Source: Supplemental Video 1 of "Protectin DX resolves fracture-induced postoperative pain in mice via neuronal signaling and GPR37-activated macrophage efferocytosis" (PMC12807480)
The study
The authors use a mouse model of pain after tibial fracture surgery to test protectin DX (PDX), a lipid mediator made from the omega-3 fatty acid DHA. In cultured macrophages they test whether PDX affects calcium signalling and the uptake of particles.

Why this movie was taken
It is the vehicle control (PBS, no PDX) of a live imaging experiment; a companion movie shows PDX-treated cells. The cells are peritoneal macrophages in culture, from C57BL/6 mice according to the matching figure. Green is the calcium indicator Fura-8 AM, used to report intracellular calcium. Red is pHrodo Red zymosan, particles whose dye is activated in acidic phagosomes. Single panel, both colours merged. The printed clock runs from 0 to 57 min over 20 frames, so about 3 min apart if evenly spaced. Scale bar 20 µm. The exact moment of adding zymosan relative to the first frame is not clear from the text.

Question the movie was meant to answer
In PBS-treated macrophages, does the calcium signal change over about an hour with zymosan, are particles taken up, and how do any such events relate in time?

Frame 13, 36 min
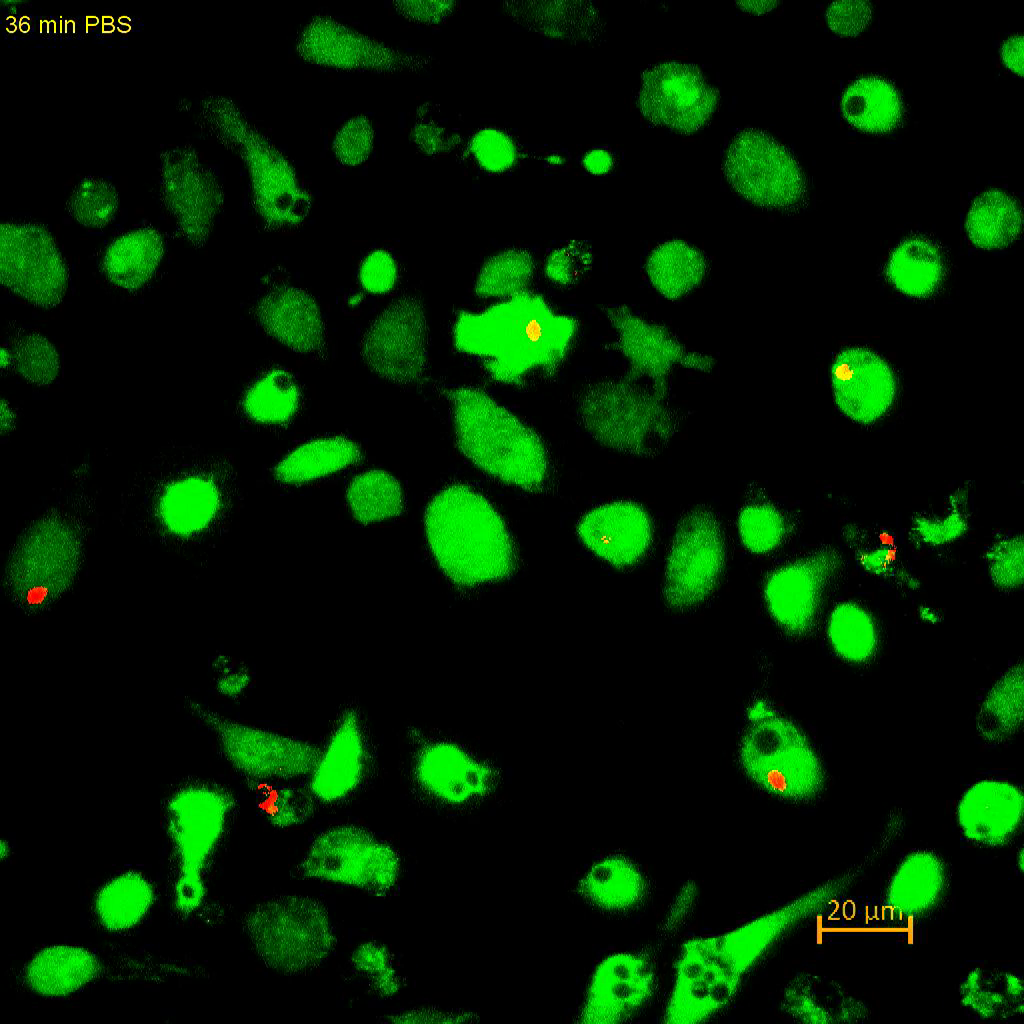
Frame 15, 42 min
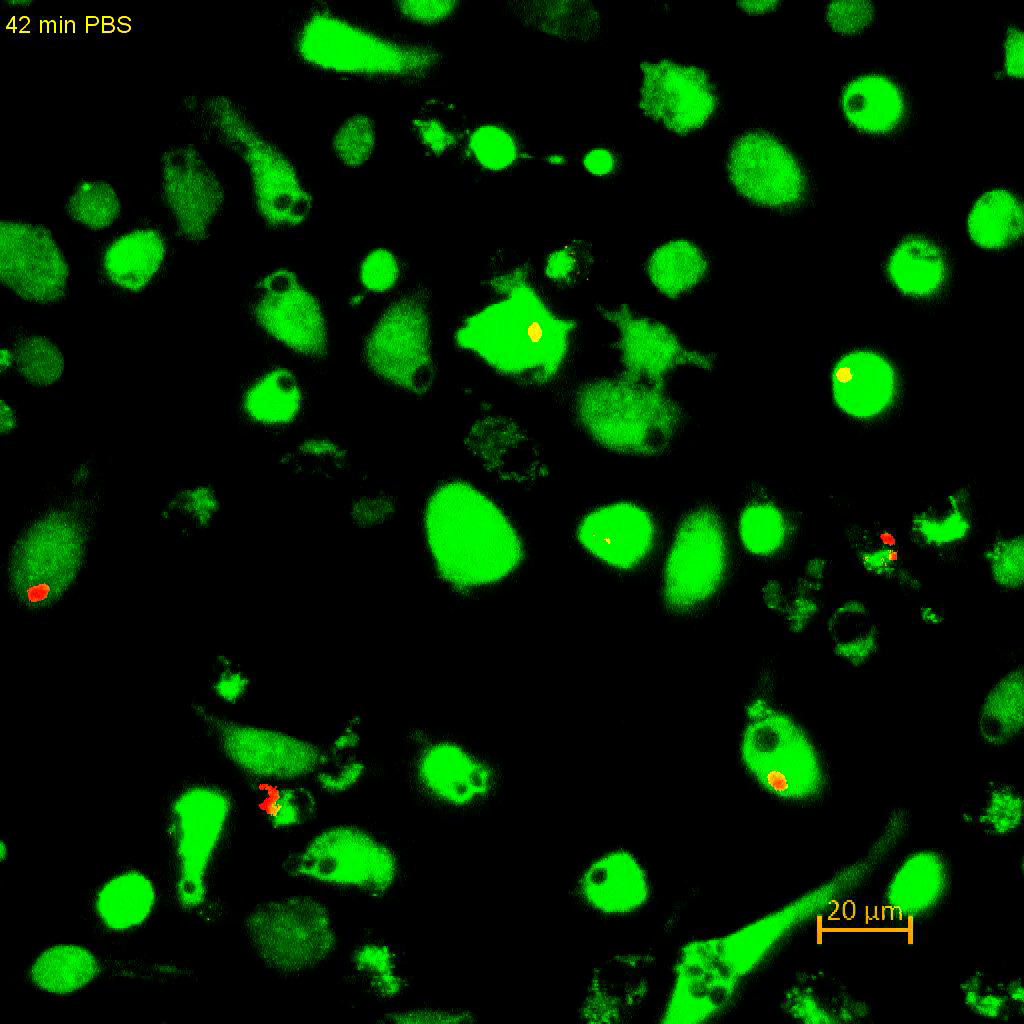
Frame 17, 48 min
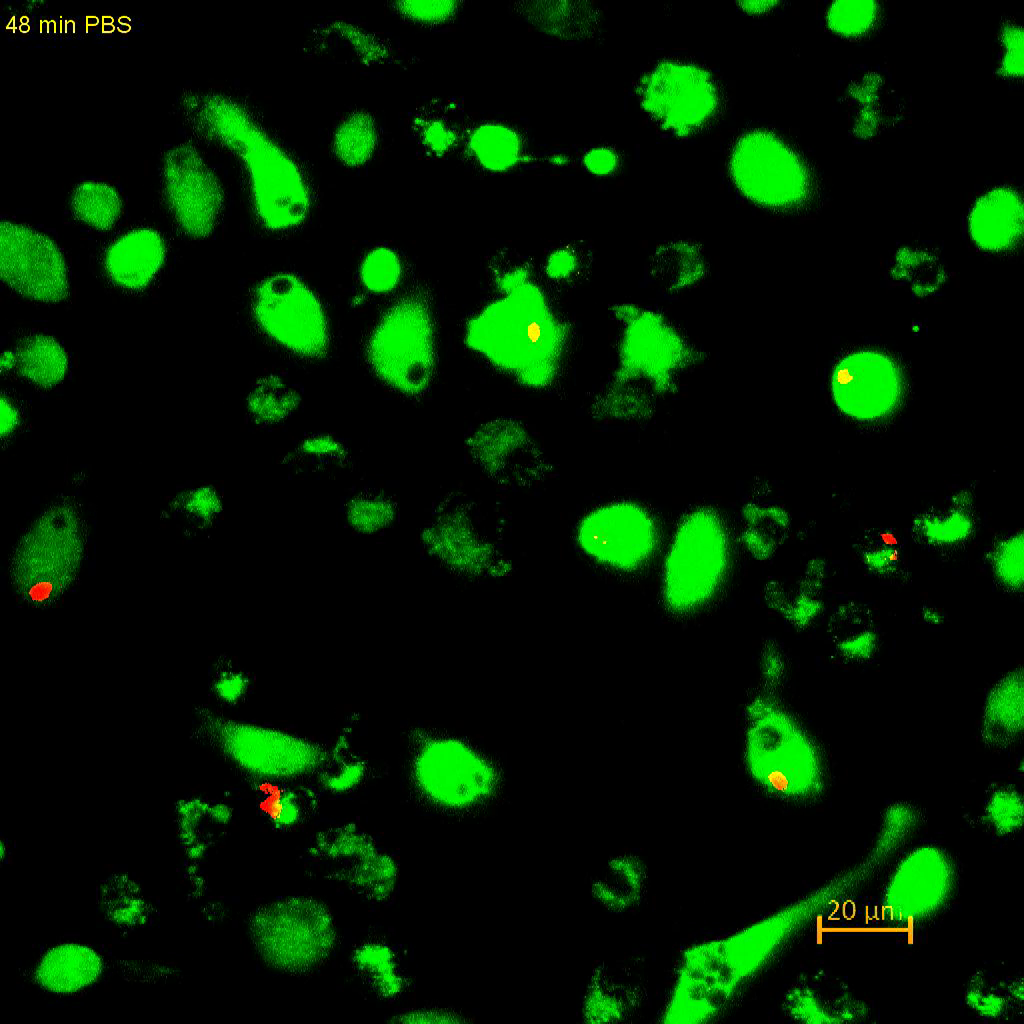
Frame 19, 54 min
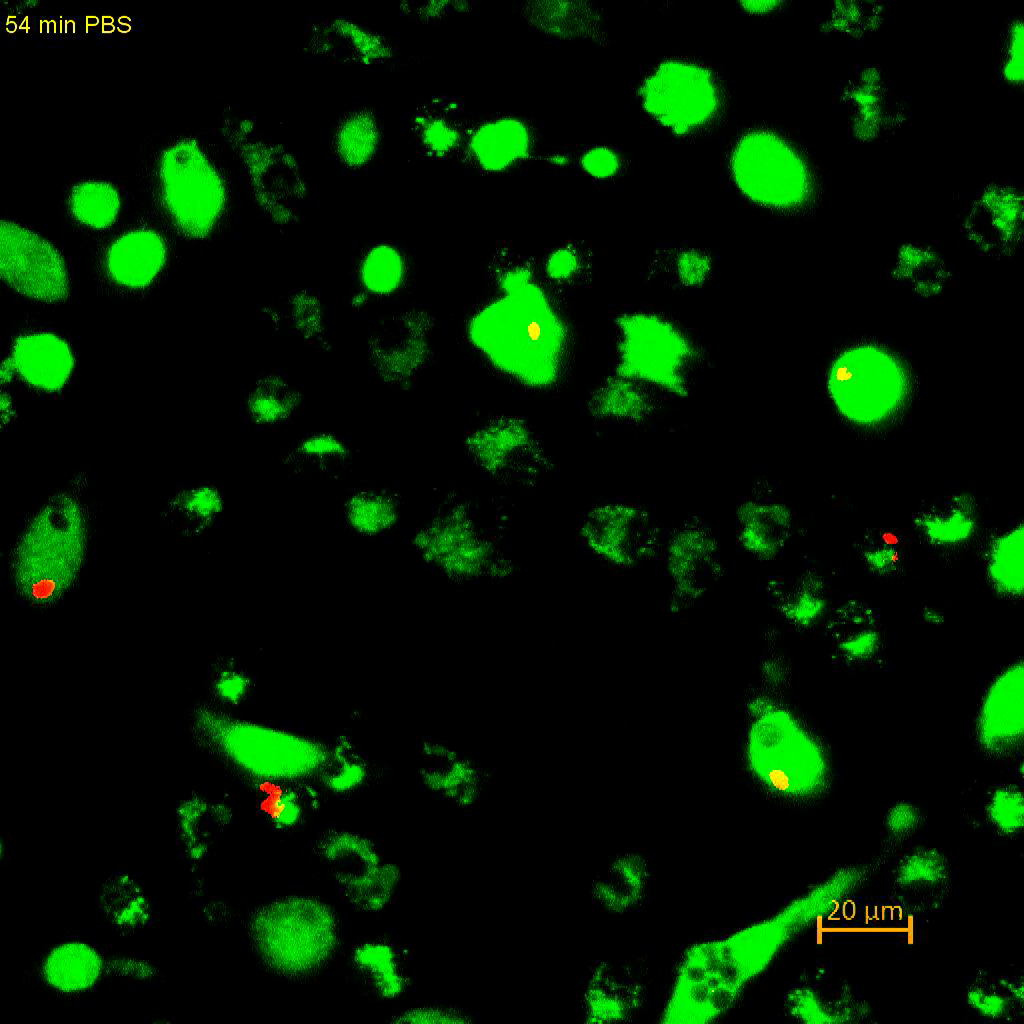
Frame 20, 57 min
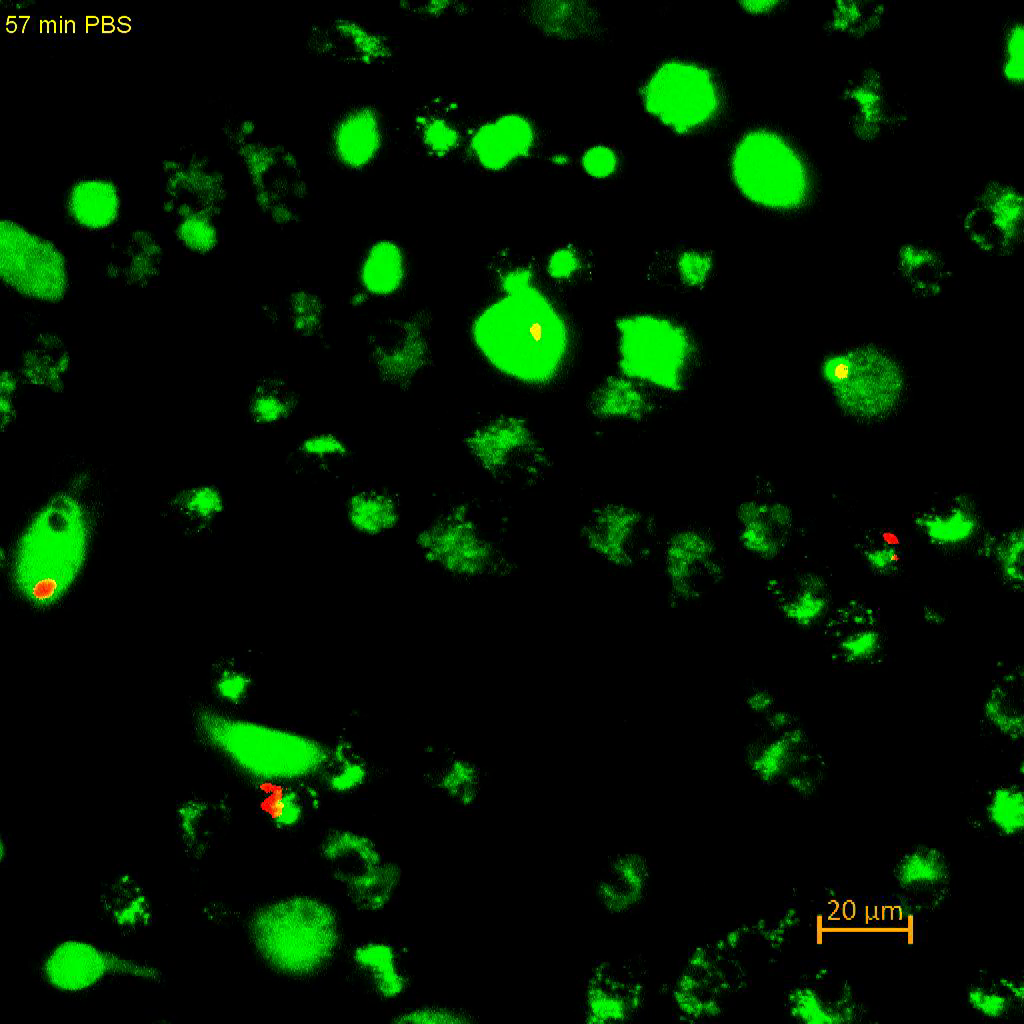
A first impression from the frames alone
Lysed macrophage remnants brighten again for 10-20 min after losing cytosolic Fura-8. Seen: several cells drop to faint patches when diffuse Fura-8 is lost. The faint patch then becomes a smaller, clearly brighter body over the next frames. The spindle and small round cell do this from 42 to 57 min, and the speck-bearing cell from 33 to 57 min. Known: AM esters become fluorescent wherever esterase meets residual ester, and Fura dyes can accumulate in organelles. Inference: if membrane-compromised remnants still gain signal, part of the population-wide Fura-8 rise could be continuing dye hydrolysis, organelle trapping or compaction rather than cytosolic calcium. Alternatively, organelles in the remnant may fill with calcium, or a partly resealed fragment may reload. This would be an internal test of the indicator that the notes do not use.

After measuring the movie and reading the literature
Some dead macrophage remnants regain calcium-dye light
In the one untreated dish filmed, macrophages that suddenly lose their soluble dye leave granular remnants, and 12 of 13 that formed by 42 min then grew brighter, so some of the green signal is gained without an intact dye-filled cell; the cause is untested.

What cannot be tested comes first: there is no death dye, organelle stain, dye washout, ratio or z-stack, so cell lysis, the compartment and the cause are inferences.

In the vehicle dish, macrophages brighten and then lose their smooth green signal, typically within one 3-min frame, leaving granular remnants, some with a nucleus-like hole. The first reader saw some brighten again, and they do. All four named remnants that I boxed end brighter: the small round cell 52 to 231, the spindle 147 to 291, the cell beside the dumbbell 68 to 210, and the speck cell 124 to about 200, the last mostly condensing after two frames.

Among 22 isolated remnants, 12 of 13 that formed early gained signal (median 1.8-fold, area not smaller), but 6 of 9 that formed later faded. With equal 6-min follow-up the split is again 12 of 13 against 3 of 9; starting one frame later lowers the early result to 10 of 13 and 1.38-fold. So this is not a rule for all remnants. Gain follows movie time rather than remnant age.

In the PDX movie, 0 of 9 large remnants end brighter, though three show one small upward step. That dish starts bright with a fading haze, while the PBS dish starts nearly black. The dishes therefore differ in more than PDX. The best reading, about 45%, is dye still being loaded into surviving organelles in the PBS dish. Against it, intact cells kept rising while remnants slowed (few cells), and the paper's described Fluo8-AM protocol, if used here, replaces the medium after loading. Calcium filling of organelles is possible, as in permeabilised cells given ATP. Settling into focus is also possible: fine contrast rises modestly in the round remnant but falls in the spindle.

Remnants gain about 2.7 counts per pixel per frame against 19 in intact cells. They show that signal can be gained without diffuse cytosolic dye; they do not show that the vehicle's delayed rise is artefact.

Figure 7G shows such residues without comment, 7H shows drops, and Figure 4J shows no remnant time course. The nearest work is organelle retention in pyroptotic macrophages and indicator trapped in ER. The new part is the later rise, in one movie. Dye washout, calcium-free medium, a ratio dye, organelle co-stains and z-stacks would decide.

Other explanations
1) Calcium filling of surviving organelles (about 25%). For: ER-trapped indicator in permeabilised cells brightens when SERCA fills the ER with ATP (PMC7181174). Against: ATP should be lost on lysis (established knowledge); 0 of 9 PDX remnants gain. Not separable from dye gain at one wavelength.
2) Compaction or settling into the focal plane (about 23% as main cause). For: the speck cell condenses; the small round remnant grows in visible area and its relative fine contrast rises modestly, 0.149 to 0.187, which could be settling; no z-stack. Against: the large spindle doubles while fine contrast falls, 0.271 to 0.186; area does not shrink in most early remnants; 0 of 9 PDX remnants gain.
3) Global gain, laser or focus drift (about 4%). Against: rises and falls occur in the same frames; late slope correlates weakly with row and column (-0.15, 0.19). A red-spot stability check gave no usable reference.
4) Neighbours' released dye binding debris, or resealing and reloading (about 3%): untested; no smooth cytosol outline returns in the cells viewed.
The PDX fall may reflect bleaching, crowding or other imaging settings: background differs between dishes, so the contrast cannot be assigned to PDX.

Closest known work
PMC10611922 (opened) is nearest in biology: pyroptotic RAW macrophages lose cytosolic calcein violet and keep MitoTracker-labelled organelles. Different: no later gain in the passages read; no calcium dye.
PMC7181174 (opened) is nearest in mechanism: AM indicator trapped and cleaved in ER, retained after saponin, brightening on calcium uptake. Different: deliberate permeabilisation, low-affinity dye, added ATP.
PMC10970462 (opened): loading and efflux distort AM-dye readings; live cells.
PMC11695261 (search result only): pyroptotic corpses and filopodia.
Left as new: a later rise of indicator light in 12 of 13 early remnants of spontaneously lost macrophages in one vehicle movie.

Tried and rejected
In-plane compaction alone: rejected for most early remnants. Gain drift: made unlikely. 'Lysed remnants brighten' as a general rule: rejected (6 of 9 late PBS remnants and 9 of 9 PDX remnants end dimmer). Residual draining or unequal follow-up creating the early/late contrast: not supported. The first PDX filter returned no remnants because cells are crowded, so it was redone with background subtraction on footprints >4000 px. Explaining the whole population rise by this gain: rejected on size.

